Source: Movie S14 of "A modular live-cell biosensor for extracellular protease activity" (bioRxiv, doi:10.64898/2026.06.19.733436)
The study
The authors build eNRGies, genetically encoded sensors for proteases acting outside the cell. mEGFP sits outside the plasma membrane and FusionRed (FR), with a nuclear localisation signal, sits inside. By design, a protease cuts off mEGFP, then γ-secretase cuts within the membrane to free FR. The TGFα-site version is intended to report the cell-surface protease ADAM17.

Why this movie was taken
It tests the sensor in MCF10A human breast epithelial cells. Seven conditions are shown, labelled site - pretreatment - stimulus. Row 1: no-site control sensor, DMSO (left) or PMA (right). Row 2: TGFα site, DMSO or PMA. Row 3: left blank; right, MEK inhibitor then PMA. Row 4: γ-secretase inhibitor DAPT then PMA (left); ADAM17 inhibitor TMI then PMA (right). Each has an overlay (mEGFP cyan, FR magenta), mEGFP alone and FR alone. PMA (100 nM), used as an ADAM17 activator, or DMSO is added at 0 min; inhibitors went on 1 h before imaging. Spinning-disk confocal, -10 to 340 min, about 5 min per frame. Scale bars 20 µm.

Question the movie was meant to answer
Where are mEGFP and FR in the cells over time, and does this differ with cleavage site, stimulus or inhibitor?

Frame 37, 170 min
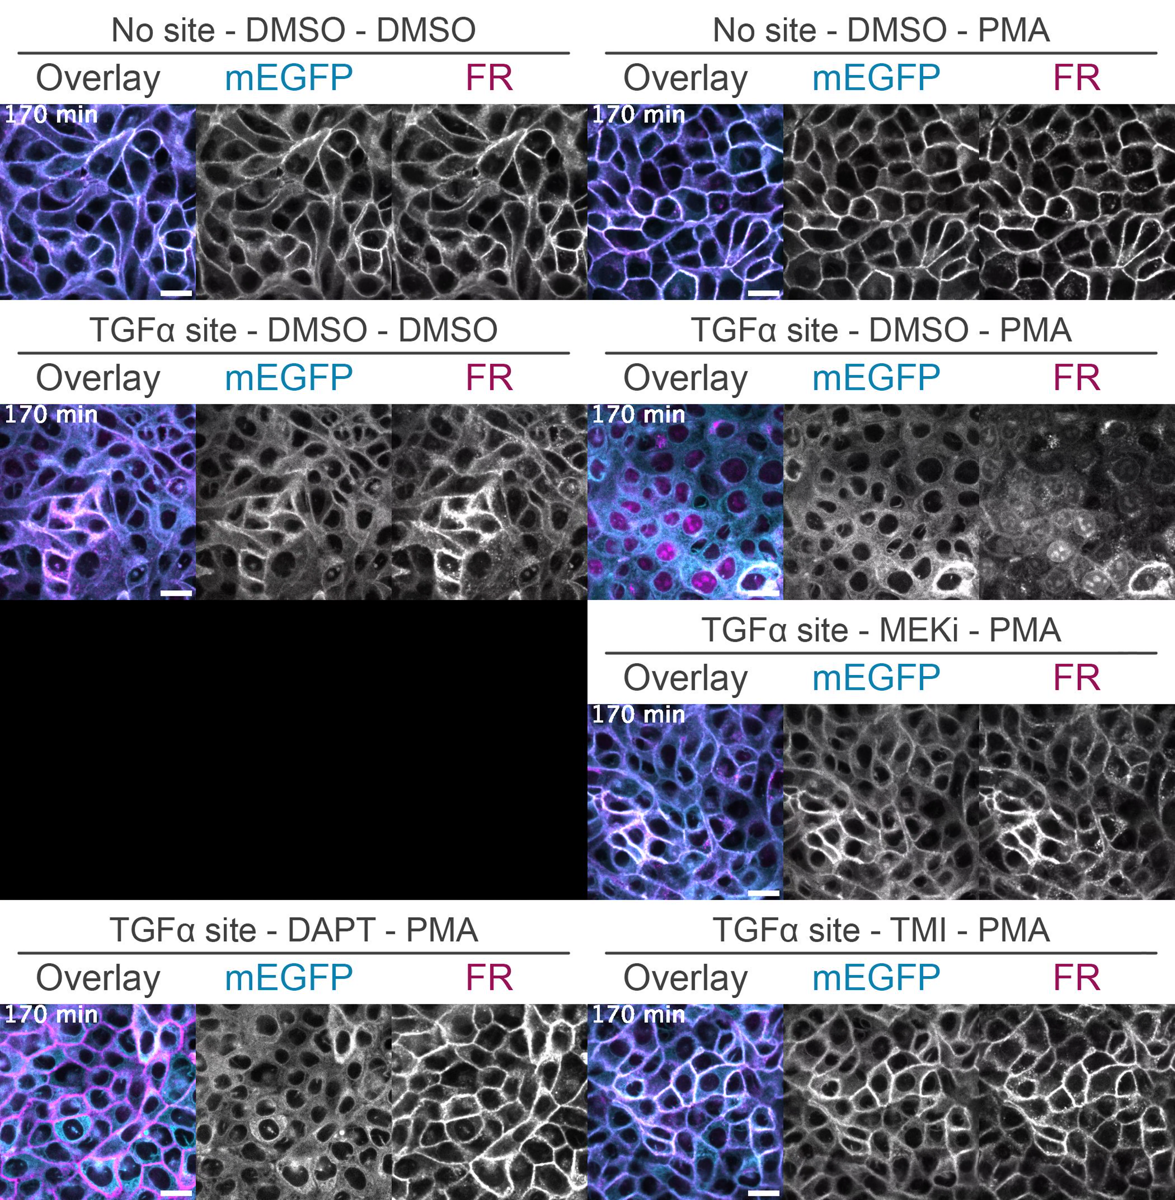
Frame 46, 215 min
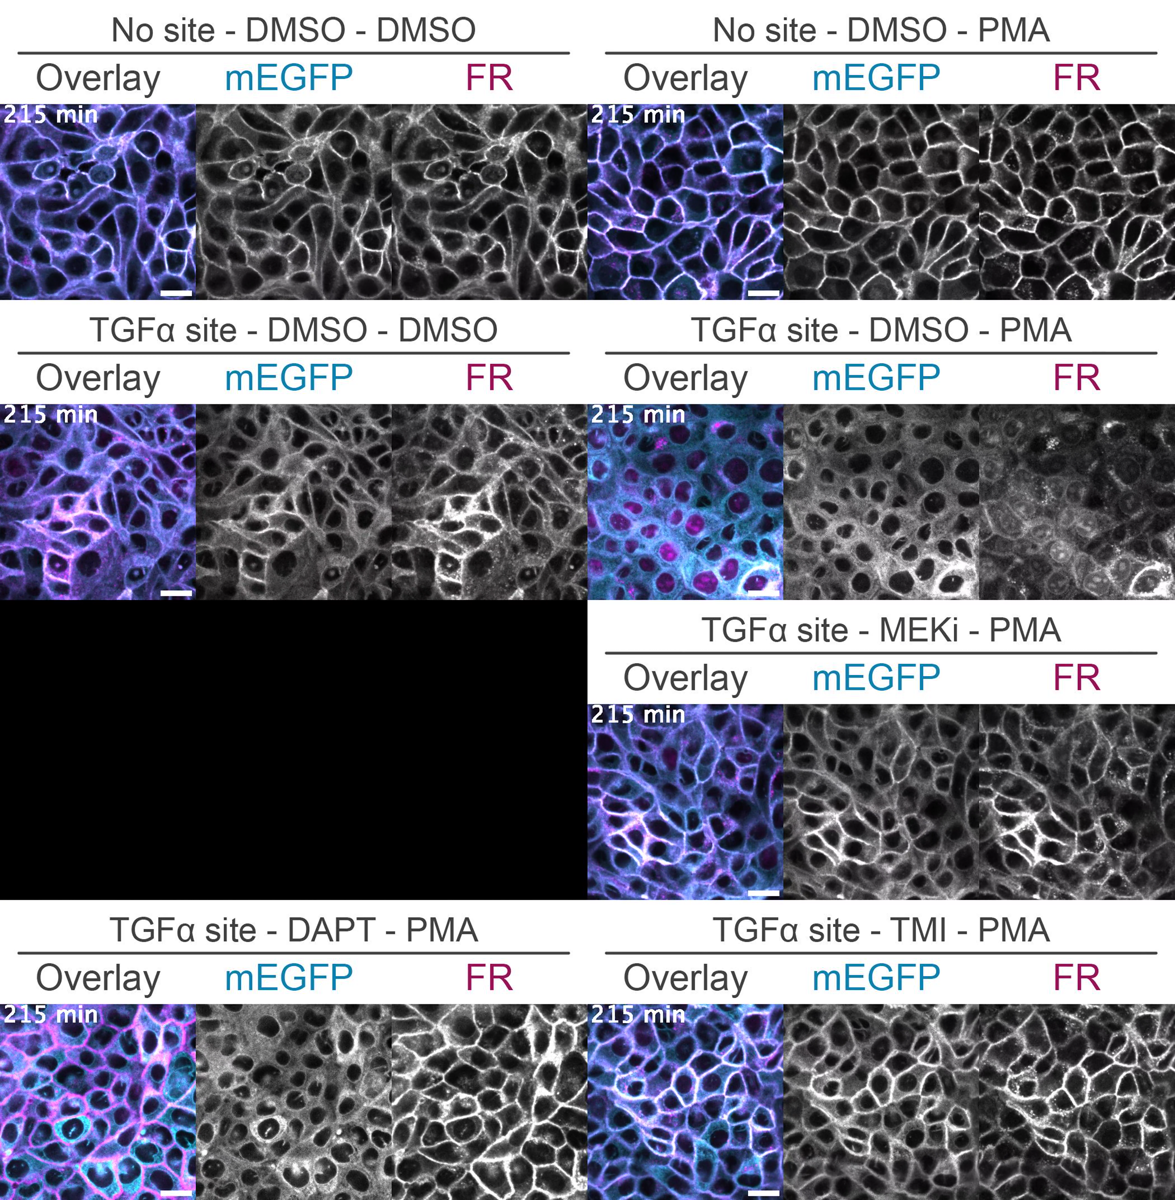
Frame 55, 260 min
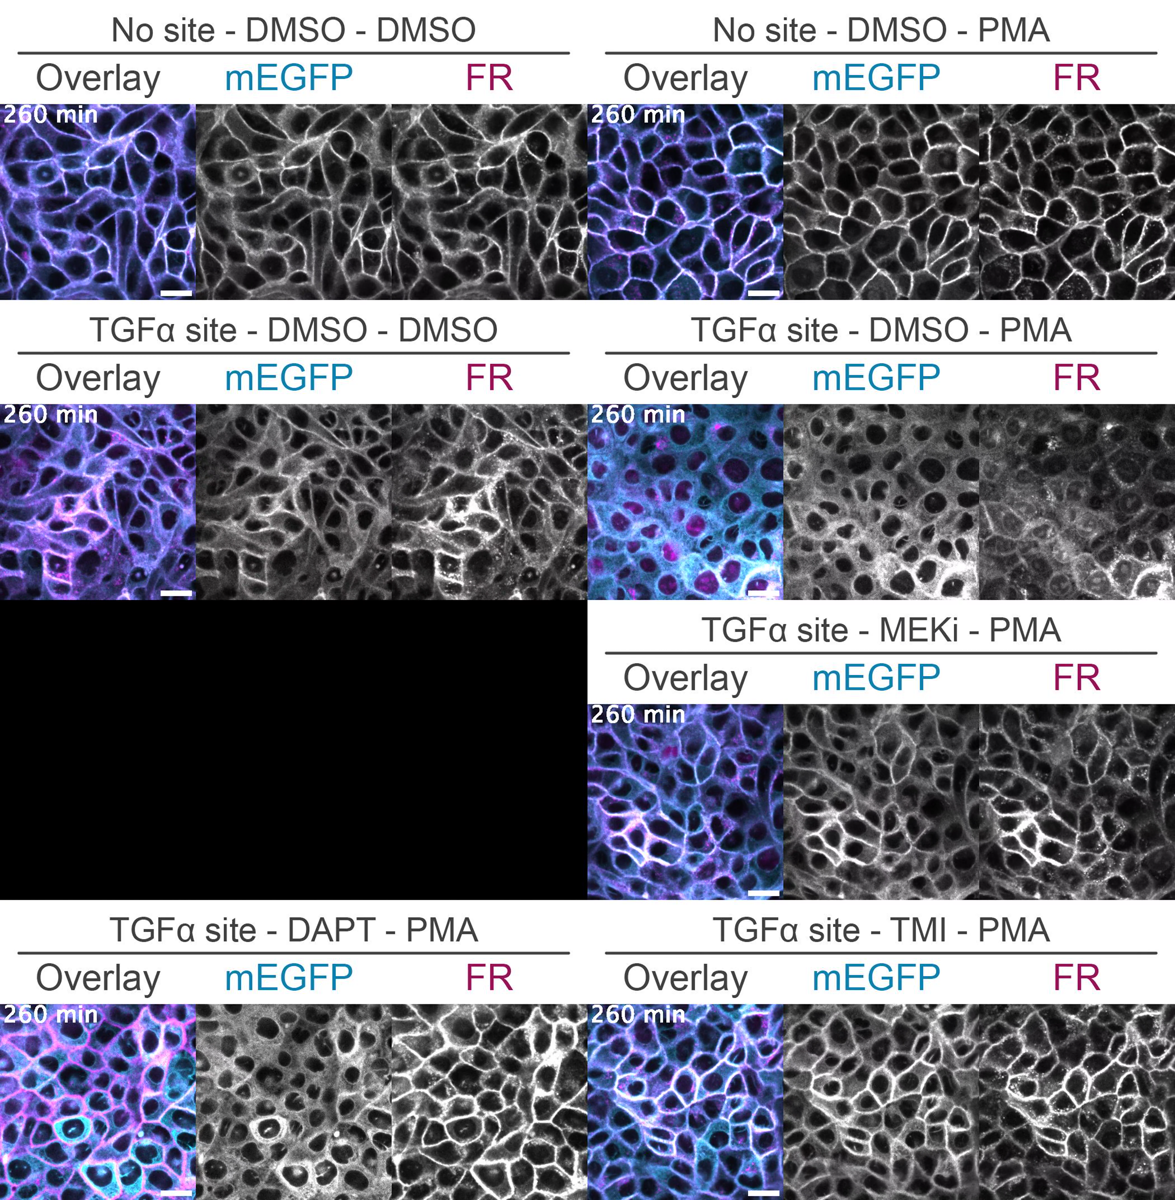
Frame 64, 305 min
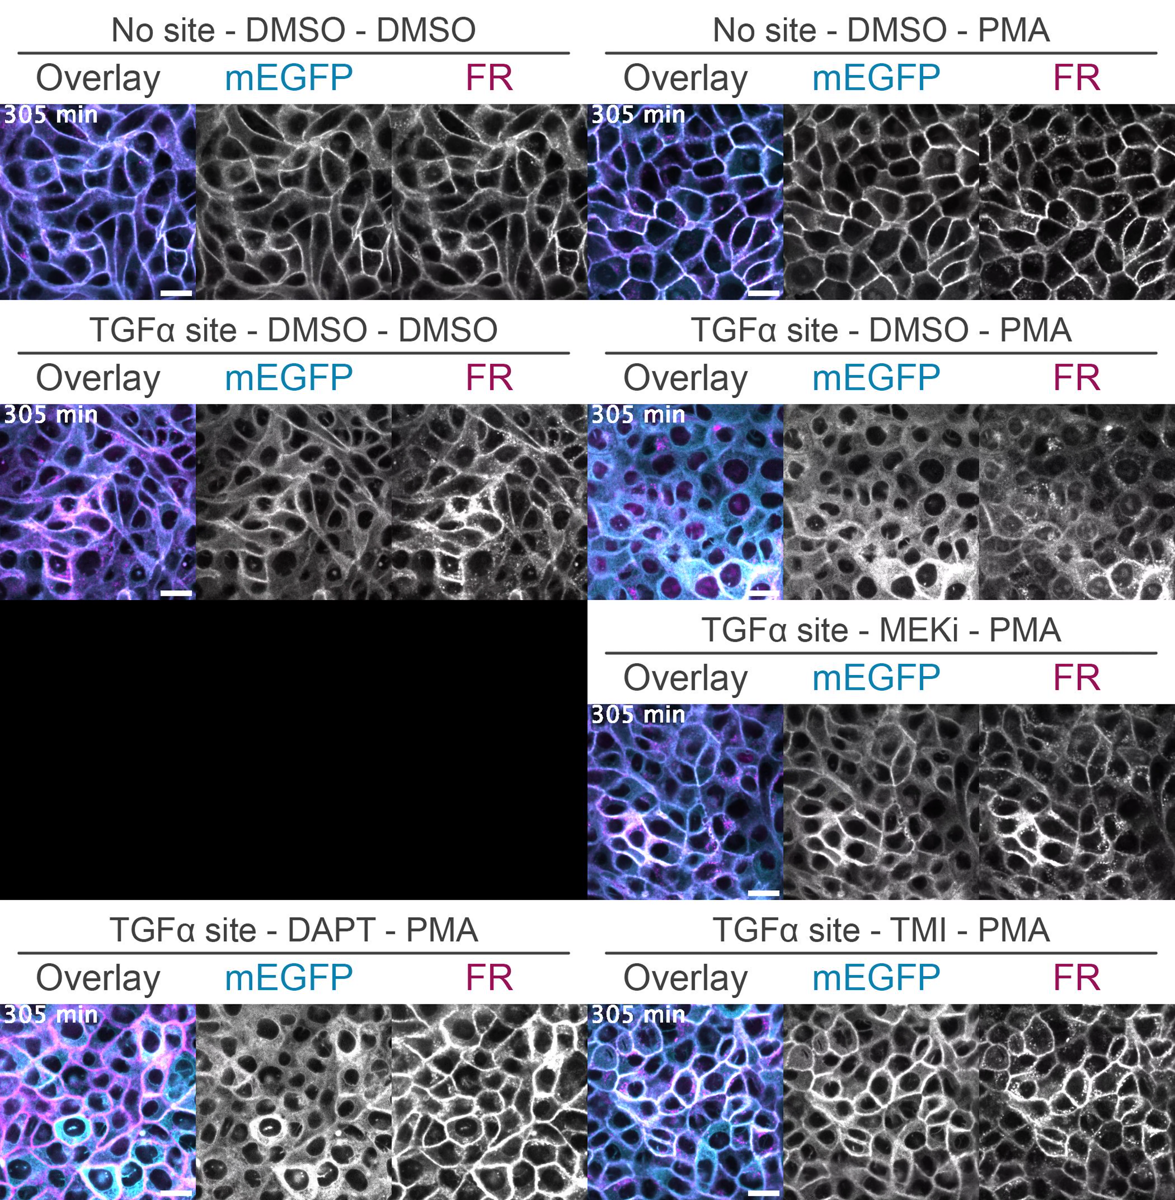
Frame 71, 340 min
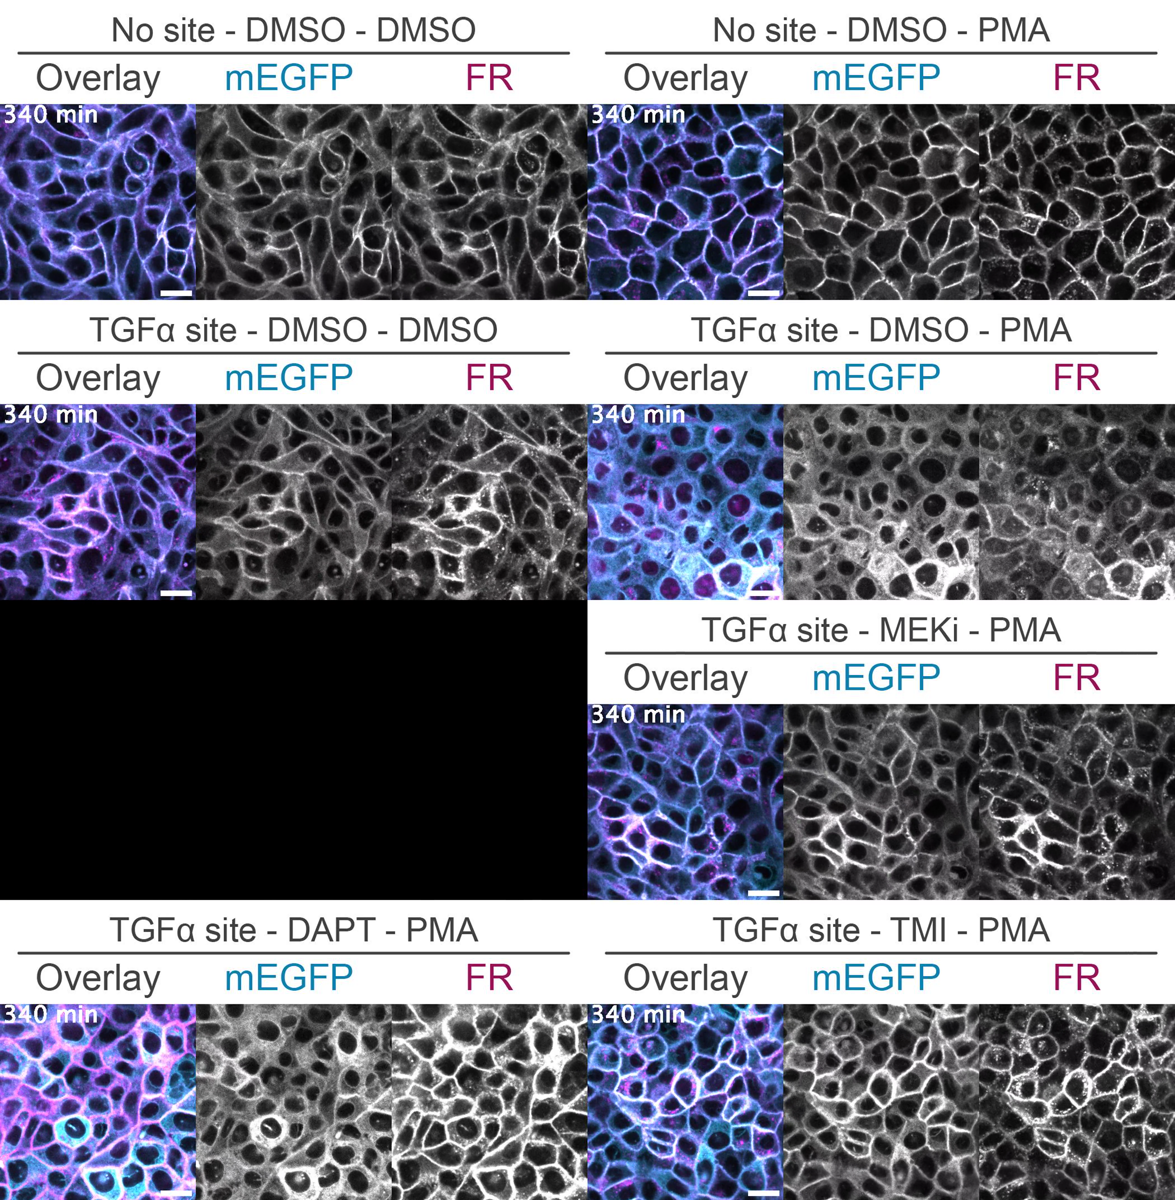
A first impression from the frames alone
Surface sensor partly returns while PMA is still present, without a second nuclear FR wave. Frames: after losing both labels from most borders by about 80 min, stronger expressors regain thin FR borders and fainter mEGFP borders from about 230-260 min, and these are clearer by 340 min. Nuclear FR does not rise again. DAPT-treated cells regain some mEGFP borders over a similar period. Inference: surface cutting may be weakening through ADAM17/iRhom2 down-regulation, PKC desensitisation or ERK feedback, so delivery wins. The parallel in the DAPT field argues against a change limited to γ-secretase. Rising sensor production or a focal shift could also contribute. If cutting is weakening, the sensor resets within hours and reports shedding capacity, not PMA presence.

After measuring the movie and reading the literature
Cut sensor partly returns to cell borders
In one field of breast epithelial cells, a sensor stripped from the cell surface after PMA partly reappeared at 52 of 73 followed border pieces by 5 to 6 hours, while only 1 of 35 followed nuclei brightened again; weaker cutting and greater sensor supply probably both contribute.

The causal test is missing. Nothing in this field measures ADAM17, iRhom2, PKC or ERK, and no inhibitor was added late. What follows separates what is seen from what is inferred.

Seen: in the one MCF10A field given PMA without inhibitor, FR fell by 150-200 min at 63 of 73 border pieces chosen before PMA. By 310-340 min it had risen again, by more than a quarter, at 52 of 73; in the DMSO field 30 of 76 rose and in the MEKi field 15 of 81. Return is partial, about a quarter of the loss in the lower cells, and is not restricted to strong expressors. Only 1 of 35 tracked nuclei brightened late, and 14 dimmed. Focus was steady over this time.

mEGFP is less convincing. It rose at 37 of 73 pieces, against 18 of 76 with DMSO, but once divided by local brightness it rose at 22 of 73, no better than DMSO (28 of 76) or MEKi (23 of 81). The same holds in the DAPT field: 44 of 83 raw, 24 of 83 relative. So DAPT is weak support for falling ADAM17 activity.

More sensor is plainly part of the answer. Cytoplasmic mEGFP climbs 35-50% after PMA, also with ADAM17 or γ-secretase blocked, but not with MEK inhibitor or DMSO. The authors suspect increased synthesis.

More sensor with unchanged cutting should also send more FR to nuclei. It did not, so cutting per surface molecule has probably fallen from its peak. It has not been shown to stop: the nuclear-to-border ratio remains above its starting value. A changed breakdown of nuclear FR could mimic this.

The nearest precedent found, PMC5059621, reports that PMA leads HEK293 cells to degrade mature ADAM17, with no shedding detected at 6 h. Left as new is live reporter return in one MCF10A field. The source paper plots a related fall in the mean nuclear-to-membrane ratio over 12 samples (Fig. 7c), but does not plot or discuss border return; Fig. S10 stops at 100 min.

None of three HEK293T PMA fields refilled by 465-470 min, though HEK borders refill after TEV washout. Two of those fields lost most mEGFP, so falling supply may explain them.

Decisive test: add TMI at 240 min in both lines. Faster refilling would mean cutting continues; no change would mean it has stopped.

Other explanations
1. More sensor production alone (about 25% as sole cause; very likely a contributor). For: cytoplasmic mEGFP rises about 45% from its 80 min level in TGFα-PMA (83 to 120), about 49% in DAPT, about 35% in TMI, not in MEKi (94 to 89) or DMSO (99 to 82); SFFV promoter; authors suspect PMA-increased synthesis; mEGFP border gain tracks local brightness. Against: 1/35 nuclei brighten.
2. General late FR rise or FR maturation (about 8% alone). For: FR climbs in DMSO and MEKi fields, 30/76 DMSO pieces rise. Against: 52/73 with PMA, MEKi 15/81.
3. Changed γ-secretase, import or nuclear FR breakdown hiding a second wave (about 7%). Cannot be excluded; nuclear FR is the only flux readout.
4. Focus or cell-shape change (about 5%). PMA sharpens no-site borders, but this ends by about 90 min; late sharpness is steady.
PMA loss from the medium is untested.

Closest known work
Nearest, opened: PMC5059621 (passages), Control of ADAM17 activity by regulation of its cellular localisation, 2016. Same: PMA causes mature ADAM17 to be internalised and degraded; no shedding detected 6 h after PMA in HEK293, not re-inducible at 6 or 12 h, recovery at 36 h. Differs: HEK293/HeLa, blots, flow cytometry and bulk shedding. Left as new: live return of a cleavable reporter to MCF10A borders under PMA, in one field, and its absence in three HEK293T fields.
PMC3046143, PMC6398470, PMC12516561: search openings only, not opened; PKC isoforms in shedding, ADAM17 expression after PMA, iRhom2 control. None of the openings reports this.

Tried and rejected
Inter-nuclear profile contrast and the 'fraction above 10% of local brightness' measure missed the visible mEGFP loss and were dropped. Backward-tracked borders are selection-biased, so only forward tracks support the claim. Focus drift after 170 min, duplicate frames and saturation were rejected as causes. The claim that stronger expressors alone recover was rejected (34/47 lower, 18/26 upper). mEGFP return beyond cytoplasmic brightening was not supported by counts. S7 ridge values are not comparable with S10/S12 because of magnification. Checks gave no results.

